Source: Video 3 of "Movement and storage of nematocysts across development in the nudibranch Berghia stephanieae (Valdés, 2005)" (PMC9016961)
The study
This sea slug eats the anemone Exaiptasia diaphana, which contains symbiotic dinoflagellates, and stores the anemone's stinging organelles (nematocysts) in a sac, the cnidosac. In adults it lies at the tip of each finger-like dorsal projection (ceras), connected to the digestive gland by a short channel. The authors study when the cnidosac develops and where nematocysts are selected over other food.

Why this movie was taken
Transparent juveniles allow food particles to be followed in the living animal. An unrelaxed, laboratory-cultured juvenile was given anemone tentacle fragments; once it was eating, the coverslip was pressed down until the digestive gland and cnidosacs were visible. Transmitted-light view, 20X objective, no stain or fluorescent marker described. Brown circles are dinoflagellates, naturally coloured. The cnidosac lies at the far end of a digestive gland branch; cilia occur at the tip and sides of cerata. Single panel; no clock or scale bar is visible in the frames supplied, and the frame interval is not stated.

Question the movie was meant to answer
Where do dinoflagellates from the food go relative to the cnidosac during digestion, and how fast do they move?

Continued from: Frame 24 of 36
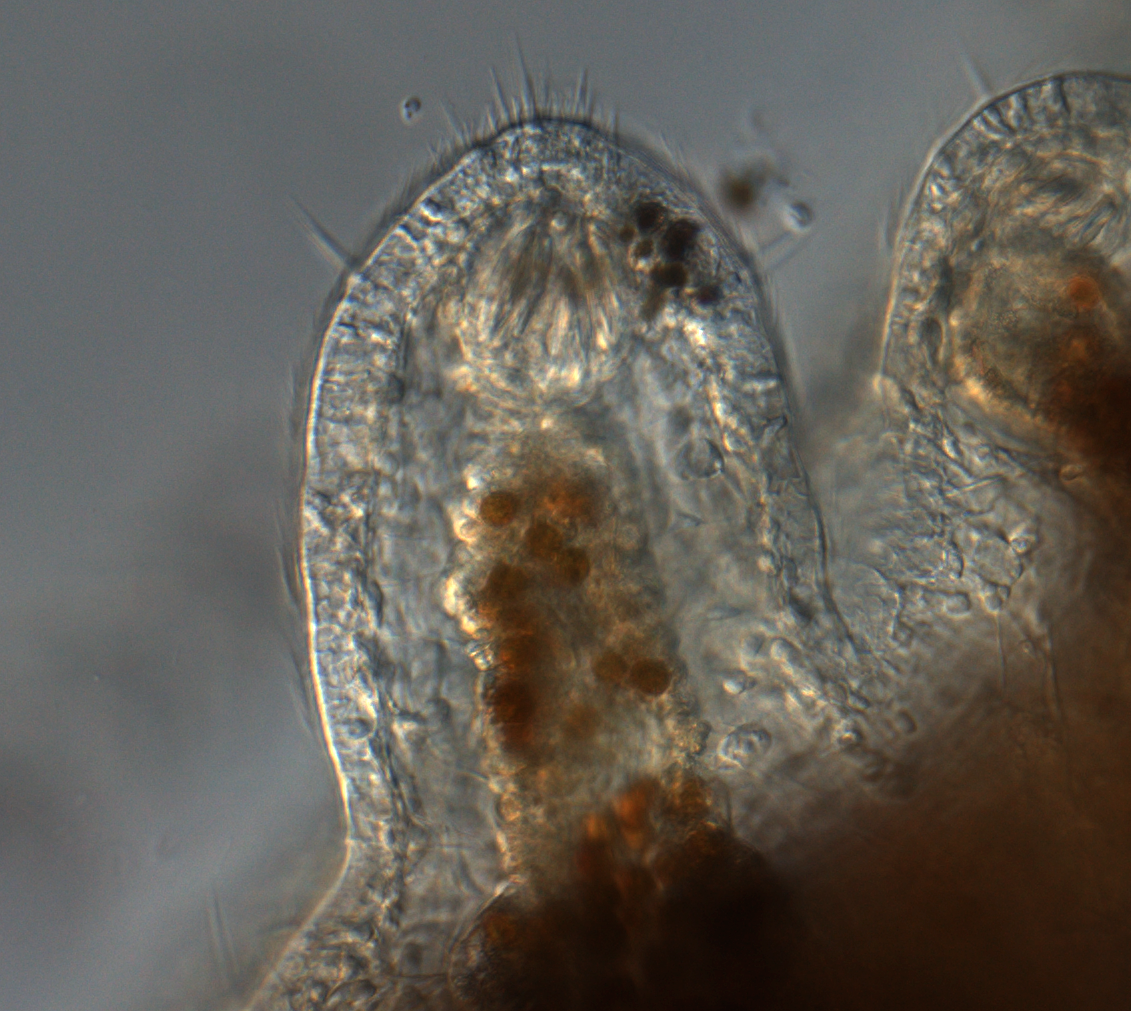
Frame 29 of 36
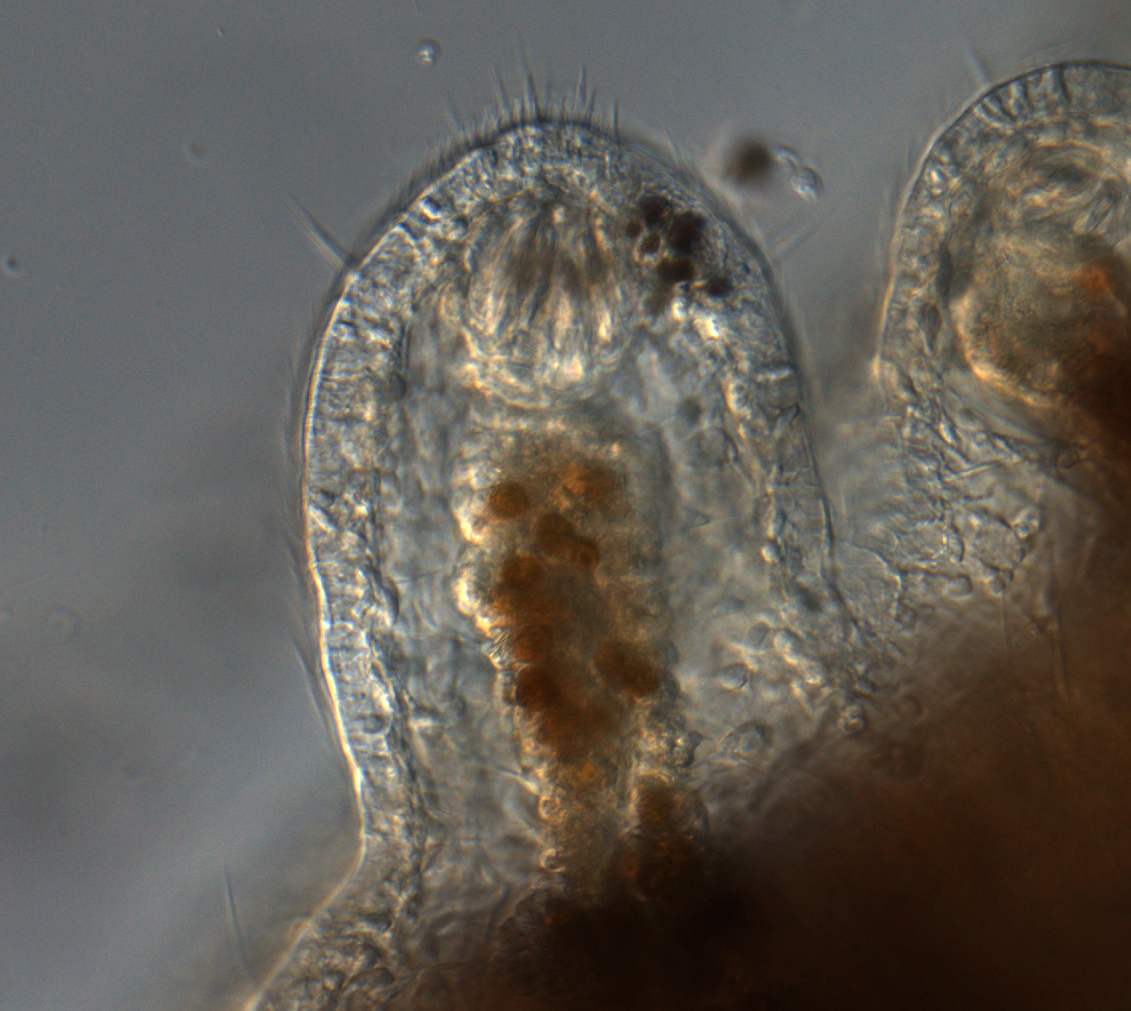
The gland's squeeze has moved to its base, as a travelling, peristalsis-like contraction would do. In the first frame the loose algae at the base drop out of view, probably into the body, and over about three frames the proximal part narrows by some 30% to a thin neck. The far end stops narrowing and its tip becomes blunt and flat-topped, but it widens only by a few percent, in the last two frames, so relaxation there is slight. The middle also narrows, so algae on opposite sides draw together and the pale lumen between them fills with brown; some food may also have been pushed back up from the base. The branch then barely changes, which suggests a held contraction or a pause. The neighbouring gland is fullest just as this branch empties, then grows paler.

The pair beside the wall moves inward with that wall yet stays together, as expected if these algae are lodged or intracellular.

The cnidosac keeps its nematocysts and takes in no visible algae. Its base has regained a rounded edge, so the earlier tapering was probably stretching by the narrowed gland rather than the channel opening.

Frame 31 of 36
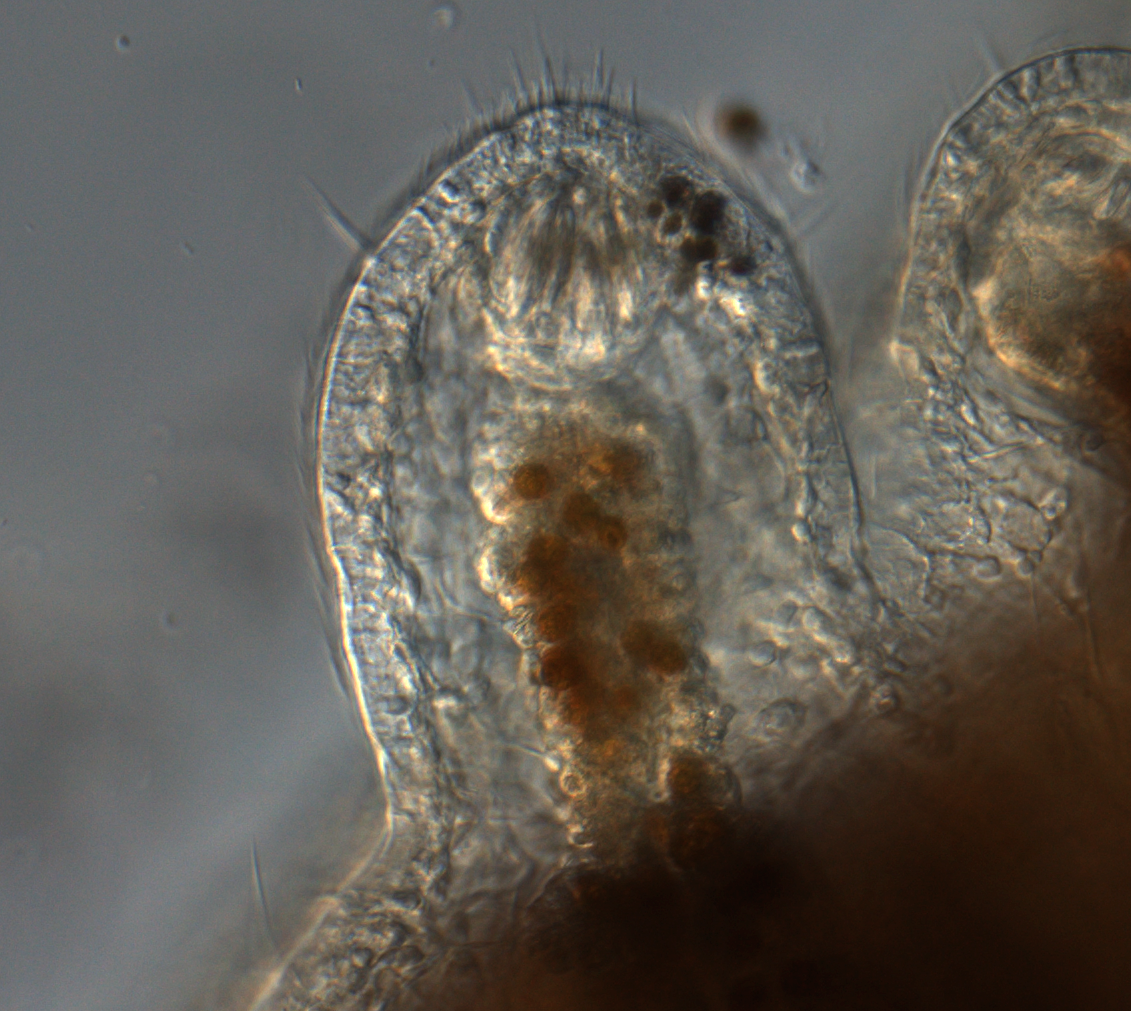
The gland branch is nearly at rest in its contracted state, and no food is exchanged with the cnidosac. The ceras and its neighbour shift together in about equal steps over the two frames, the ceras by a little under one alga's diameter and its neighbour by about two-thirds of that, so the animal is probably moving or being displaced under the coverslip. Relative to the gland wall, the algae keep nearly the same arrangement and the wall facing the free side stays bulged. The proximal neck is still narrow but has begun to widen, by about 7%, more than the ceras around it (about 2%), so the gland may be starting to relax.

With central and wall-side algae both still, this pause cannot tell lodged or intracellular algae from those merely packed into a collapsed lumen. It does suggest that any cilia in the gland are not moving these algae noticeably on their own, which supports muscular squeezing as the main driver of the earlier bulk flows.

The cnidosac keeps its nematocyst bundles and rounded base, with the pale band clear, so the junction probably remains closed.

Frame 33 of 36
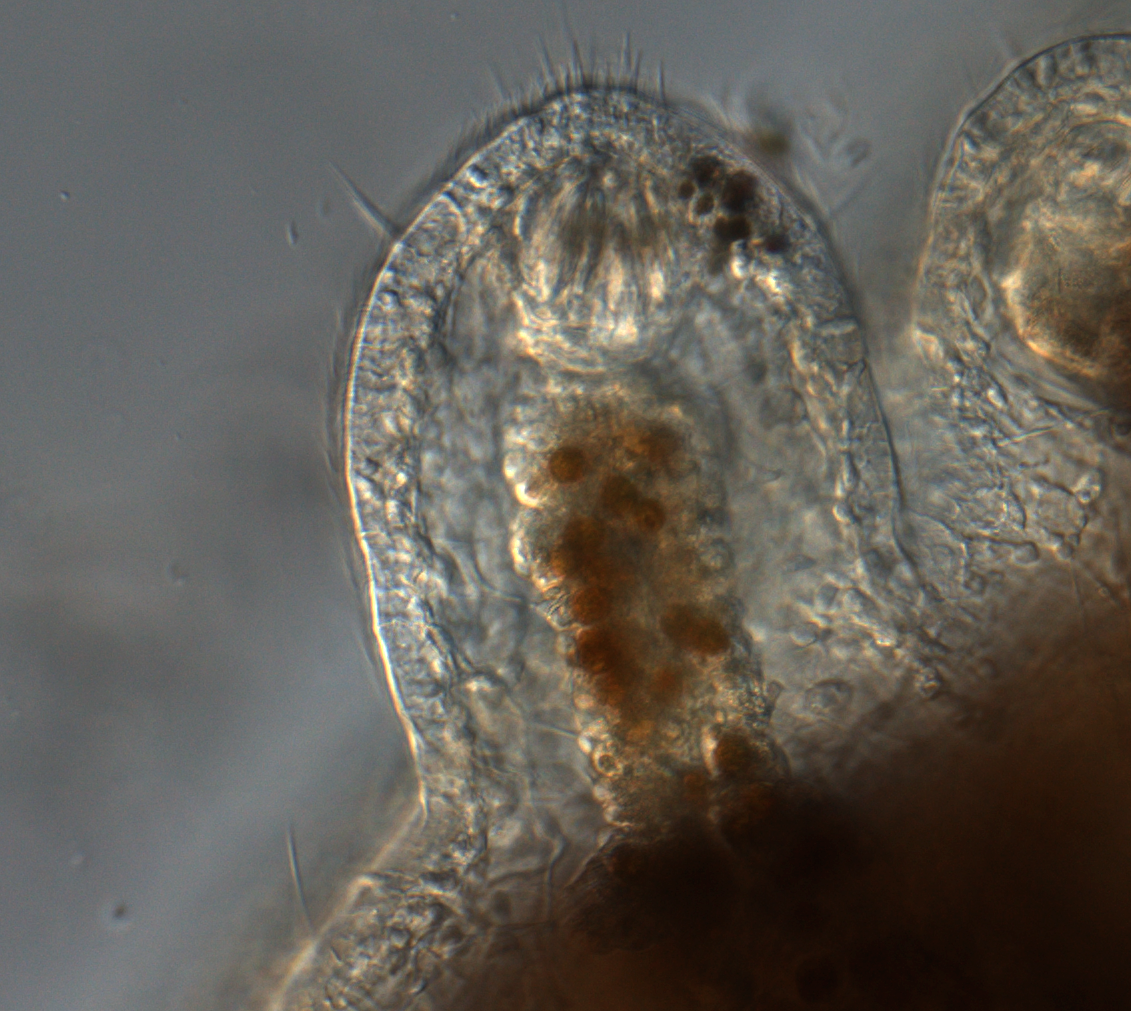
The gland branch is relaxing slightly but still moves no food, and no exchange with the cnidosac is visible. The neck widens by a further 8% and the middle of the branch by about 5%, somewhat more than the ceras as a whole (2-3%). Central algae, the clump along the side nearest the neighbouring ceras and the narrow neck all move together with the gland wall, so the contents are being carried along, not transported through the lumen. The cnidosac's nematocyst bundles and rounded base move with them, and the pale band stays clear, suggesting a closed junction.

The larger change is in the animal's body. The whole ceras shifts by about one alga's diameter, a little more in the second frame than the first, and nearly twice as far as its neighbour, so the gap between them narrows. That difference means the tissue is deforming, through body-wall muscle, movement of this unrelaxed juvenile or coverslip pressure. Yet the displacement moves no algae along the gland, so body movement of this size is not enough to drive transfer. This favours the gland's own contraction for the earlier flows, without excluding stronger external pressure.

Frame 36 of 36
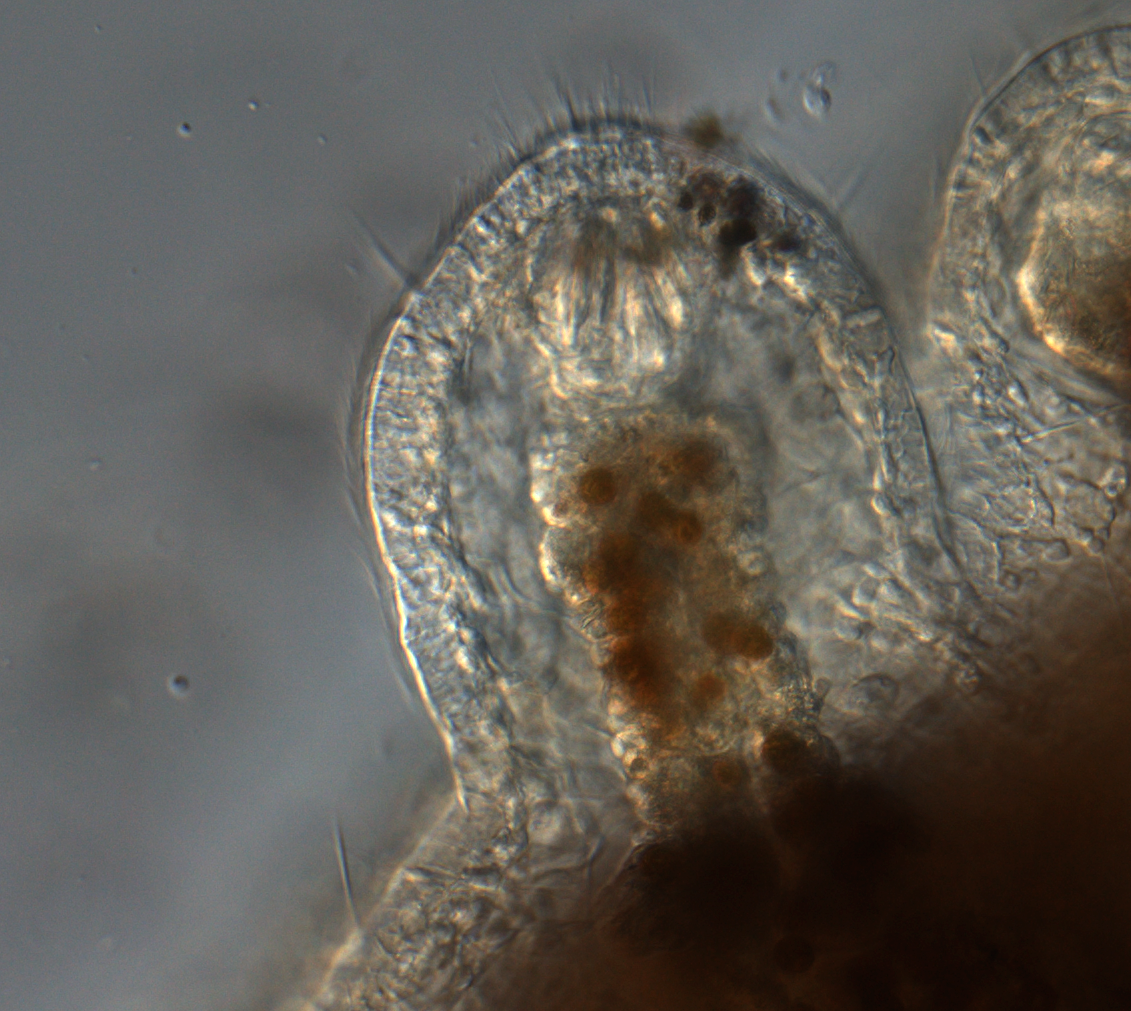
The ceras now shortens toward its base and broadens slightly, yet the gland and cnidosac exchange no visible food. Most of this happens in a single step midway through the interval: the tip and sac move basally while the gland's base keeps almost the same level, so the algae crowd together along the axis in unchanged order. Longitudinal body-wall muscle shortening a fluid-filled ceras probably explains this, though coverslip pressure could also deform it. The gland broadens too, its neck by about a tenth, so it continues to reopen slowly. Neither this shortening nor the gradual widening drives visible transfer, which suggests that food moves when the gland changes width quickly and, for the sac, when the channel is open.

The pale band remains free of algae and the sac's nematocyst bundles persist. Brownish areas between the distal bundles look sharper, probably from a focus change, since no food crosses the junction.

Overall, the algae's visit to the sac was temporary while nematocysts stayed, pointing to selective retention inside the sac. Algae entered as the gland narrowed and left as it widened. Bulk transfers took one to a few frames, but without a stated frame interval their speed is uncertain.

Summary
The ceras works as a blind-ended pump: a digestive gland branch moves food by narrowing and widening, and a gated junction admits some of it to the cnidosac, where nematocysts are stored. Times are frame numbers, because no frame interval is given. At frame 1, dinoflagellates fill the gland and none are evident in the sac. Between frames 1 and 4 the gland narrows, the junction opens and algae enter the sac's lumen between the nematocyst bundles, lengthening the sac by about a tenth. They stay while the gland is narrowest (about 12% below its starting width at frame 7). As it widens again the sac shortens and algae stream back, mostly by frame 12; the last obvious one leaves by frame 15. The nematocysts remain, probably held inside cnidophages. By frame 19 the sac has closed off while the gland still fills from its base. It is widest at frame 20, then narrows, first at its far end and then at its base (to frame 29), sending loose algae toward the body. From frames 29 to 36 it slowly widens while body movements shift or shorten the ceras, without visible food transfer. Muscle probably drives the flows, although the whole ceras slims a little with the gland, so coverslip pressure could contribute.

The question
The movie answers this partly. Dinoflagellates can enter the cnidosac, but their stay is temporary: they enter by frames 3–4, begin to leave around frame 9, are mostly out by frame 12 and are cleared from the focal plane by frame 15. They return to the gland, and loose algae move on toward the body in frames 20–25. Selection against algae therefore acts at least partly inside the sac, since the channel does not exclude them; this agrees with cnidophages being described as taking up only nematocysts (PMC12205514). Capture of new nematocysts was not seen. Bulk transfers take one to two frames and the last alga about three. The study's companion movie of nematocysts carries a clock advancing 0.2 s per frame. If this movie used the same interval, which is not stated, bulk entry and exit would each take about 0.4 s and the whole visit two to three seconds.

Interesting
1. Some algae beside the gland wall keep their places while central algae stream away, clearest in frames 20–24. They could be inside gland cells, or merely lodged between them. I am moderately sure they resist flow, but unsure why; returned algae partly hide one of them around frames 14–21. Electron microscopy, or confocal imaging of chlorophyll with a membrane dye, would locate them.

2. Gland width and sac filling run in opposite directions (frames 1–15), whereas ceras shortening and displacement (frames 31–36) move no food along the gland. The companion nematocyst movie also shows the gland tip narrowing as nematocysts reach the sac. The gland may therefore be the main pump, with the sac wall assisting. I am moderately sure, because the ceras narrows slightly with the gland and the contracted gland had little loose food left to move. Phalloidin staining would map the muscle, and filming relaxed against unrelaxed juveniles under measured pressure would test its role.

3. The neighbouring branch works in opposite phase: it shrinks and loses brown food in frames 12–16 as this gland widens, then regains some in frames 22–25 as this one empties. Food may slosh between branches through the shared gland, or their contractions may alternate. I have low to moderate confidence, because focus and position shift there and only part of that ceras is in view. Wider-field, multi-plane movies tracking several cerata would test for alternation.

